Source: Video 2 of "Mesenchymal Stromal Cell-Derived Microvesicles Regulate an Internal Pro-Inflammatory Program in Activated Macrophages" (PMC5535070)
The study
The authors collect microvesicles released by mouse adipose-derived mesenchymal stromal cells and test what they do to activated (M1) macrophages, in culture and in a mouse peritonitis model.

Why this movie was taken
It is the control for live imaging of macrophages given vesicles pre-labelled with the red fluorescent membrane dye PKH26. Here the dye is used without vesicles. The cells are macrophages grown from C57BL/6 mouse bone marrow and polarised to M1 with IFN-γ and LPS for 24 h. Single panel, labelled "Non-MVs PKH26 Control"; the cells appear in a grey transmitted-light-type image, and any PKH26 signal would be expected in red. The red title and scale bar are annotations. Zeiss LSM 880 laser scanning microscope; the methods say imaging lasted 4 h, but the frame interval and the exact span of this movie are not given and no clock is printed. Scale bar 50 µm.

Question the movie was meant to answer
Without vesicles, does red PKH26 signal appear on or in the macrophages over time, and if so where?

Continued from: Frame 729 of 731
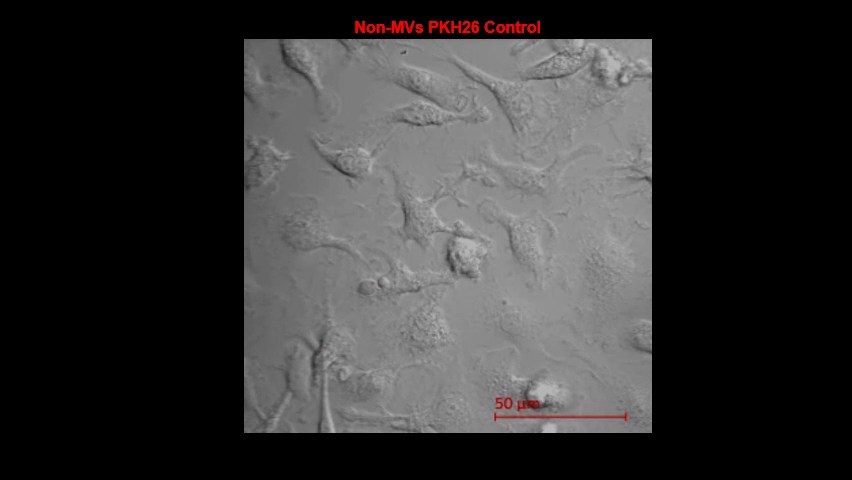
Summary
M1 macrophages survey their surroundings by coupling actin-driven protrusion to actomyosin contraction and adhesion turnover, the likely machinery here, although none of it is labelled. No clock is printed, so times are frame numbers.

At frame 1 most cells are attached and spread, with granular cytoplasm. Between 17 and 21 a granular cluster about 7 µm across arrives; the long-tailed cell binds it by about 37 and it is no longer distinct by about 139, the clearest sign of capture and probable engulfment here. By frame 69 one bridge between neighbours tightens into a cable. It becomes ragged by 99 and is gone by 189, when other contacts also break. From 235 to 385 many cells gather sheets into compact bodies and directed arms, while others flatten. Between 441 and 683 contraction, retraction and re-spreading alternate. A bridge built from both ends by the star-shaped and upper cells (about 640-655) parts by about 703, and a few sheets spread again by 729. Many cell bodies stay in the same neighbourhood while their edges turn over. In other work, LPS-treated bone-marrow macrophages spread with multiple protrusions, and protruded macrophages move fast but stay near their start (PMC11687909).

The central rounded cell is repeatedly touched but never visibly enclosed. The cells thus remain active throughout, so the lack of strong PKH26 signal is not explained by general inactivity.

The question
Without vesicles, the macrophages gained no membrane outline and no accumulating internal puncta. The exceptions were sparse and weak. A drifting extracellular particle carried signal around 379-409, and one, perhaps the same, around 501-539. The left-edge macrophage showed a weak spot on and off from about 367, at its margin until about 600 and then about 3 µm further in by 649, fading after 689. The trio's rightmost cell had a fainter speck at 651-719. The sphere-bearing cell had a barely detectable tint from frame 1, which may be autofluorescence. These traces could be bound or engulfed dye aggregates; their depth is unresolved. Gaps in the faintest signal partly follow the video's 60-frame compression cycle, so brief losses are not evidence of release.

The paper's matched vesicle-treated movie (Video S3) behaves very differently. A field of similar size starts without signal, gains scattered specks by frame 17, and ends with bright puncta over many macrophages. By the same measure, signal covers about 6,600 pixels in its last frame, against at most 24 in any control frame. If both were shown with the same settings, which is not stated, dye alone explains very little of the labelling. The answer is therefore clear against widespread labelling, but not against rare uptake of dye. It also does not establish that equal dye was present: dye-only particle numbers depend strongly on how free dye is quenched (PMC12087298).

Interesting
First, the central rounded cell persists through frame 729 despite repeated contact, although another macrophage in the field captures a loose fragment. It may be alive, display "don't-eat-me" signals such as CD47 (PMC9947010), or be dying without adequate "eat-me" signals. I am confident that enclosure is not seen, but unsure why. Annexin V, a viability dye and CD47 blockade would test this.

Second, rounding is reversible. The lower trio's middle cell rounds by 473, flattens by 533, rounds again by 653 and flattens by 729, and the upper-right mass alternates between sphere and lobes. The first is clear; the second could involve overlapping cells. Contractility cycles are plausible. LifeAct imaging with ROCK or myosin II inhibition would test them, and a DNA dye would check for division or death.

Third, one cell carries a sphere about 4 µm wide and a larger smooth lobe from frame 1; the lobe becomes a second round body, and both sit at its tip by 729. They could be retained blebs, captured apoptotic bodies or phagosomes; I have low confidence in which. Z-stacks with a membrane marker, annexin V and LysoTracker would separate these.

